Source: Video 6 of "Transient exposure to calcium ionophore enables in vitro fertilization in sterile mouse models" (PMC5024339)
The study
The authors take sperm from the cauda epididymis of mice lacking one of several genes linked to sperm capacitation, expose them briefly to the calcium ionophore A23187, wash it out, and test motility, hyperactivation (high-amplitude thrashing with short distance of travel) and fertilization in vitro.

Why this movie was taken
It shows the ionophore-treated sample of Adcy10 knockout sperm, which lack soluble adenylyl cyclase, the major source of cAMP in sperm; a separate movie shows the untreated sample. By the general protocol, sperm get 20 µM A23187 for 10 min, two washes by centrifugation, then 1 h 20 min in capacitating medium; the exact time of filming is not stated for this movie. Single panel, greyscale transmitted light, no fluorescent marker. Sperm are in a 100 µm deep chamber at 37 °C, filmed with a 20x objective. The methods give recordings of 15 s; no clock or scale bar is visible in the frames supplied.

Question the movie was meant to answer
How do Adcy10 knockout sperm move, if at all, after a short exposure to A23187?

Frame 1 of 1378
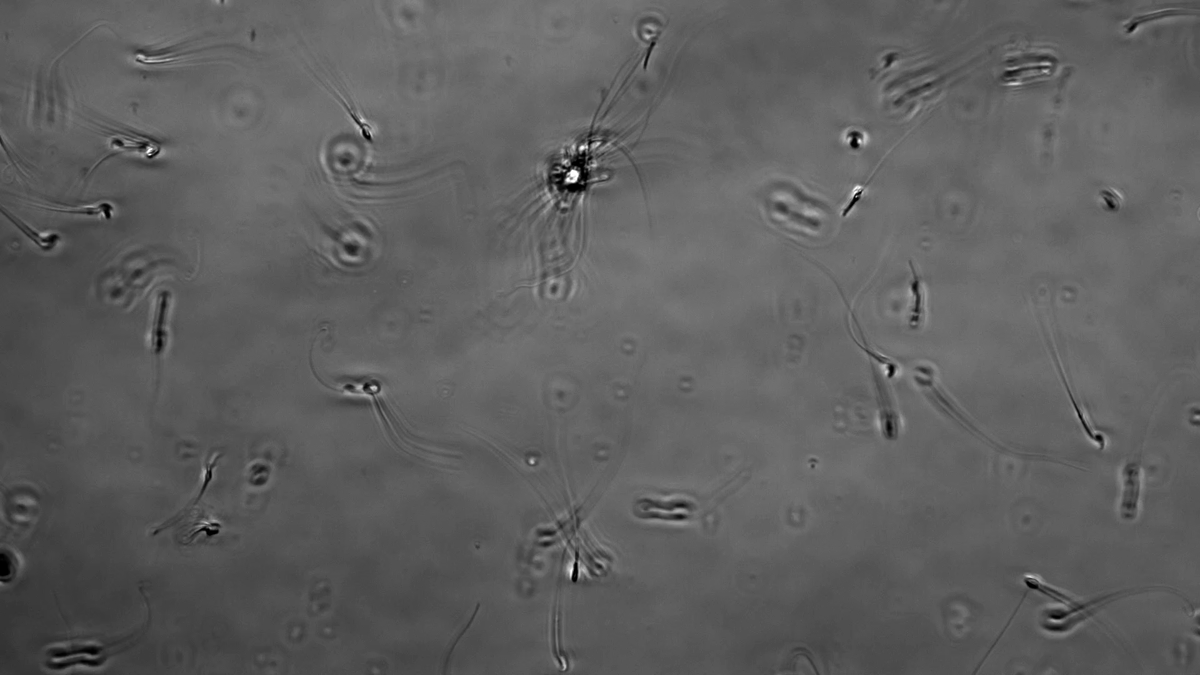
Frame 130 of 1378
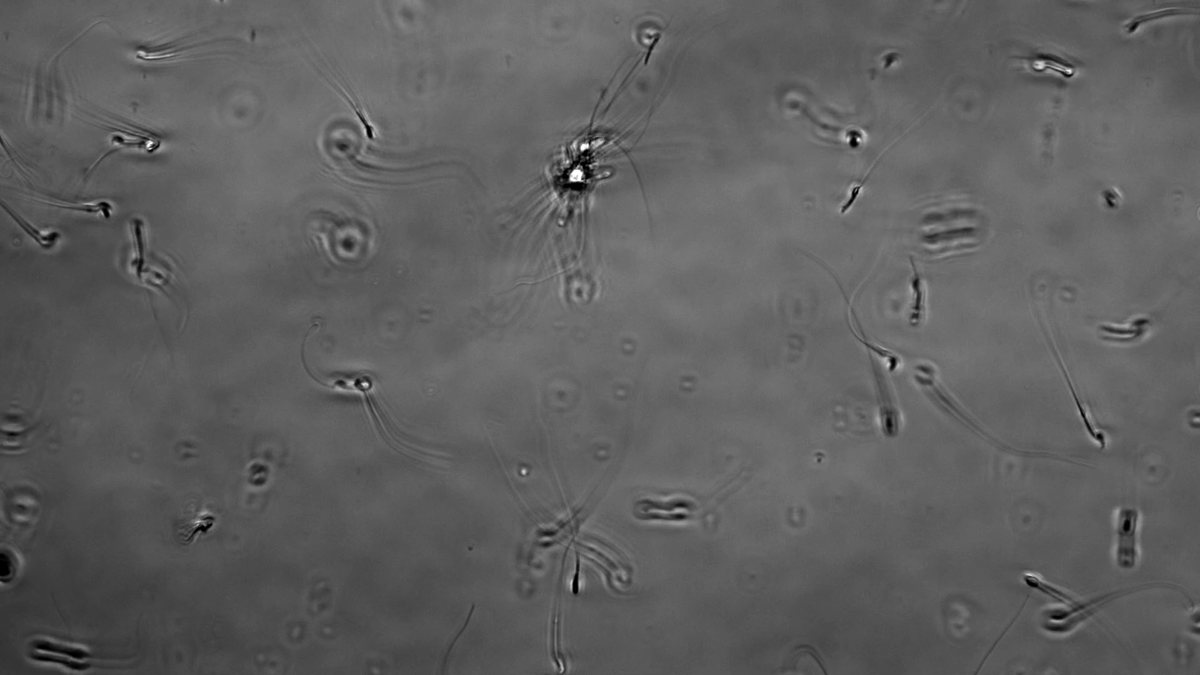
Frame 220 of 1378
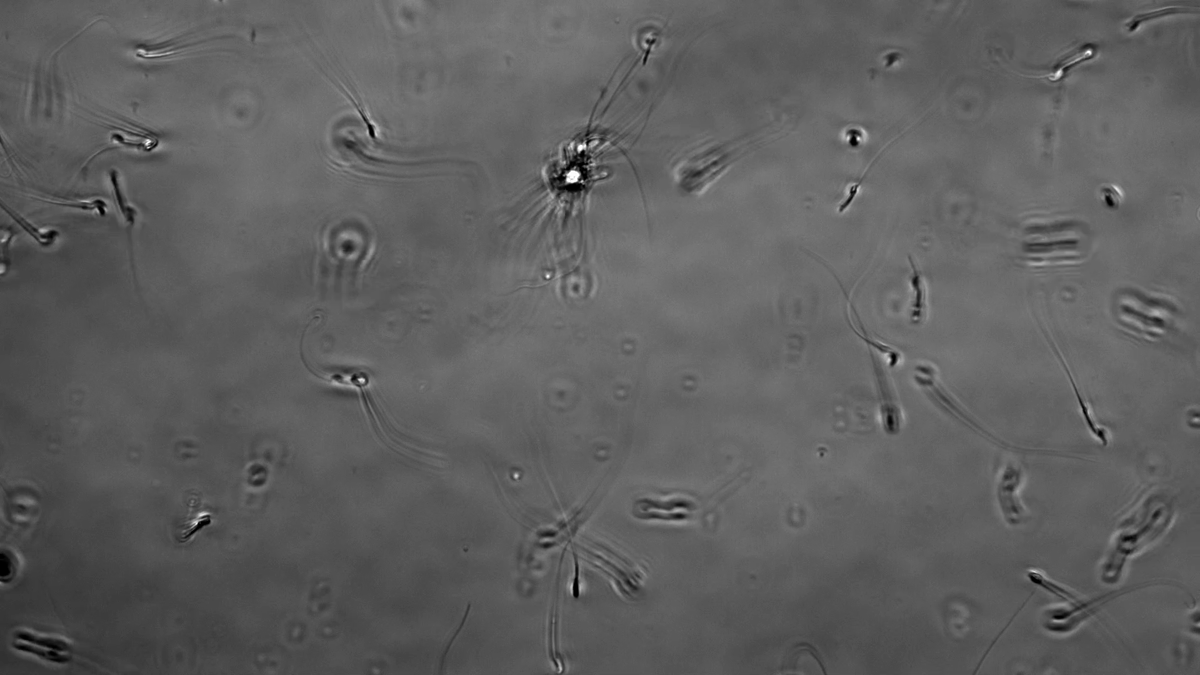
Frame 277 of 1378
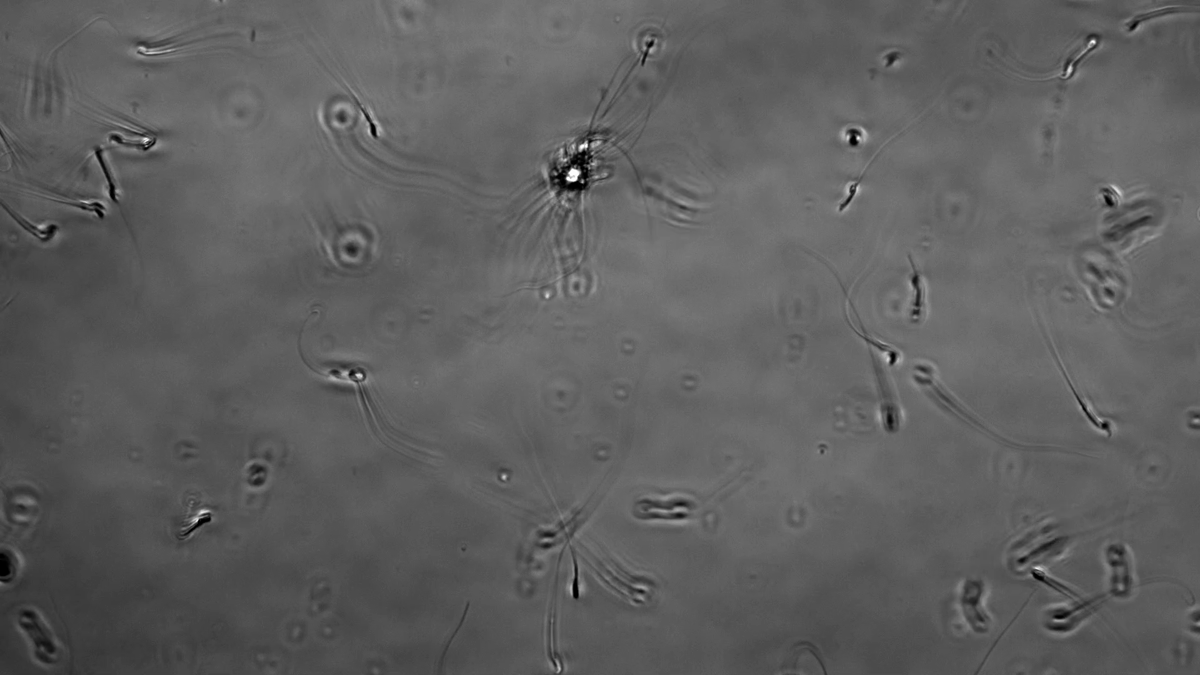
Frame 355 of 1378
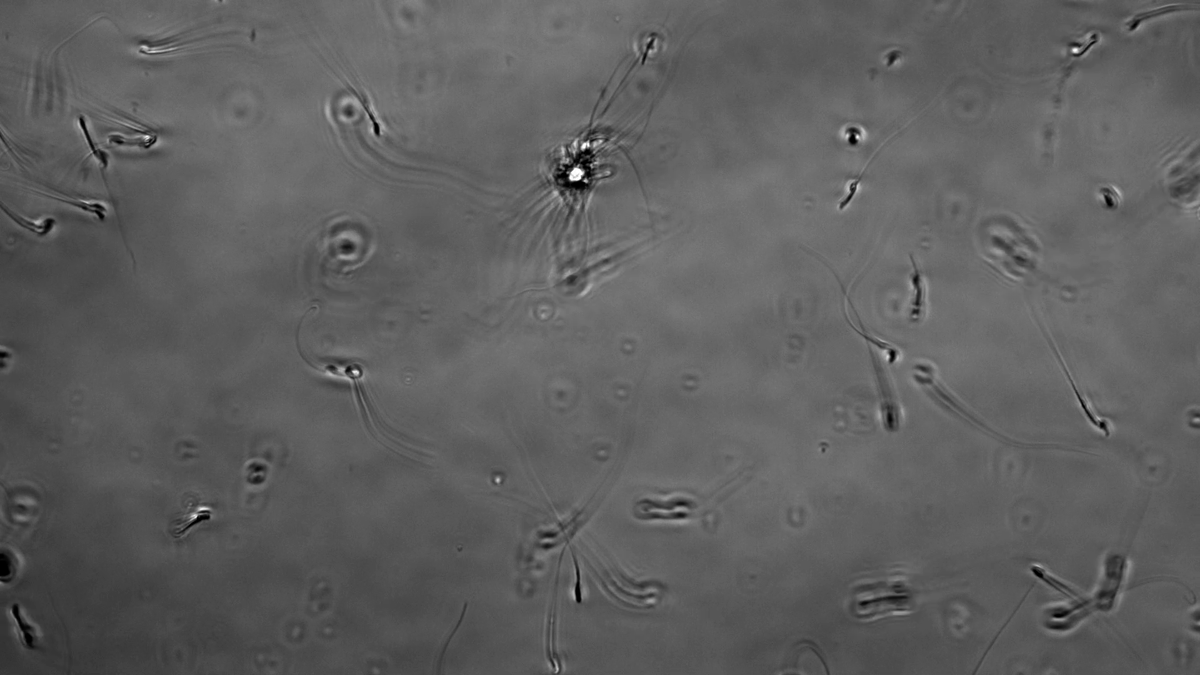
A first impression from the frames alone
The 'stationary' curl-tailed sperm creeps, then is displaced several times faster while another sperm beats beside it. Seen: the bright front of this cell moves slowly up and left from frame 1 to about 1141, by roughly two-fifths to half a sperm length by eye. The other still cells on the right hardly shift. Between about frames 1141 and 1312 the cell swings upward and reorients. It covers roughly another third of a length in about an eighth of the frames, while a second sperm, probably the formerly head-on one, beats against or beside it. This corrects notes 9-17. Inference: the early drift is weak propulsion or slow flow, and the late jump is probably mechanical, with an active sperm pushing a weak one. A motile rescued cell could therefore make an unrescued neighbour look motile. The late change starts before the focus shift near frame 1320. Two cells may overlap here from the start, so identity is uncertain.

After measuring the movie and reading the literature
Still sperm knocked aside by a thrashing neighbour
In one event, an actively beating sperm tangled with two crossed, non-beating sperm, and after about 200 frames of tangling one of the pair moved about 47 pixels in 24 frames and then nearly stopped again.

Sperm lacking Adcy10 barely move; after an ionophore pulse some swim. The first reader noticed a supposedly stationary, curl-tailed sperm that creeps, then shifts quickly as another sperm beats beside it. The movement is real, but it is one event, and its cause is inferred.

First, what is untested or went the other way. A speed step at first contact was predicted: contact lasts about 220 frames before the jump, with only a small rise in drift (0.064 to 0.095 px/frame). Swimmers overlap three other stuck cells without a comparable jump. Whether the jump follows the neighbour's beat could not be tested.

What is seen. The 'cell' is two sperm lying across each other from frame 1: a near-upright one (P), whose bright head was taken for the front, and the flat curl-tailed one (C). Before contact they look passive: P's head jitters by 0.26 px, like free particles (0.28-0.36), and tail windows change by 0.97-1.23 against 0.72 for background and 13.8 for a rotating sperm. A very small beat could be missed. The pair drifts 50 px in 936 frames and about 89 px by frame 1141. Others drift too: right-hand stuck cells move 28-44 px and free particles 37-80 px, while out-of-focus features stay put. Slow local fluid motion is the simplest cause, though velocities do not match between cells.

A circling sperm reaches the pair at about frames 943-961, and P's tail swings. Between 1177 and 1201 P moves 47 px at 1.98 px/frame, against 0.15 before and 0.08 after, with the beating body beside it. C mostly swings round. The jump precedes the focus change; no stage shift or repeated frames were found. A push or prying apart is about 85% likely. P's own beat is not wholly excluded: its tail windows change more afterwards (2.18-2.84 against 1.21), probably through the neighbour.

In the untreated movie 1 of 94 features made an abrupt step, expected where almost nothing swims. Two other treated movies were too crowded to score.

The passages, Figure 3 and supplement read do not report such events; they give motility rising from about 0-2% to 31%. Pushing needs swimmers first, so it cannot create the rescue; whether it pads the count is untested. Miscounting of immotile sperm in moving aggregates was already raised for stallion sperm, and rare contact jumps are known in algal suspensions. What remains is one filmed example of known mechanics.

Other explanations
1. Early weak propulsion (about 20%). For: the pair drifts farther than the right-hand cells and short-step velocities do not match theirs (mostly -0.3 to 0.2, one 0.56); the 0.93-0.99 correlation of displacement curves is weak, as any steady drifts correlate. Against: head jitter equals that of free particles, tails near background, a nearby particle moves as far. 
2. P jumps by its own awakened beat (about 8%). For: more change in its tail windows after the jump. Against: P nearly stops at once after 1201 and its tail fringes look alike afterwards. 
3. The moved head is a newly arrived cell (under 5%). Against: P is followed at every decoded frame of 1177-1201. 
4. Focus, stage or splicing artefact (under 3%). Against; jump before the focus change. 
5. A bond between P and C released by the push (about 50%, compatible with the main account); would explain the delay; cannot be tested here.

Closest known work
Nearest, PMC8490572 (opened; stallion sperm, A23187): raises that immotile sperm in a moving aggregate might be counted as motile by CASA, and finds no clear inflation. Same caution; differs in species and in concerning aggregates. 
PMC4992151 (opened): beads among Chlamydomonas make rare, fast contact jumps. Same pattern; different swimmer and cargo. 
PMC11855772 (opened): sAC-null sperm barely twitch and CASA sometimes scores this as slow motility; no collisions in matched passages. 
PMC7463926 (abstract opening only): bovine head-to-head agglutination. 
Left as new: one filmed example of a beating sperm apparently separating two still sperm.

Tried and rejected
Template tracking of P after frame 1141 lost it; replaced by hand reading with centroid check. The first curl_tip track went astray late; values come from a check up to 1141. Bright-dot track fails after 937, not used later. Automatic scans for abrupt steps mix swimmers and slips with real moves, so no push rate is claimed. A first draft compared the ring particle with the pair over frames 661-1300, which includes the jump; corrected to 661-1141. Searches found no report of this event in mouse sperm.

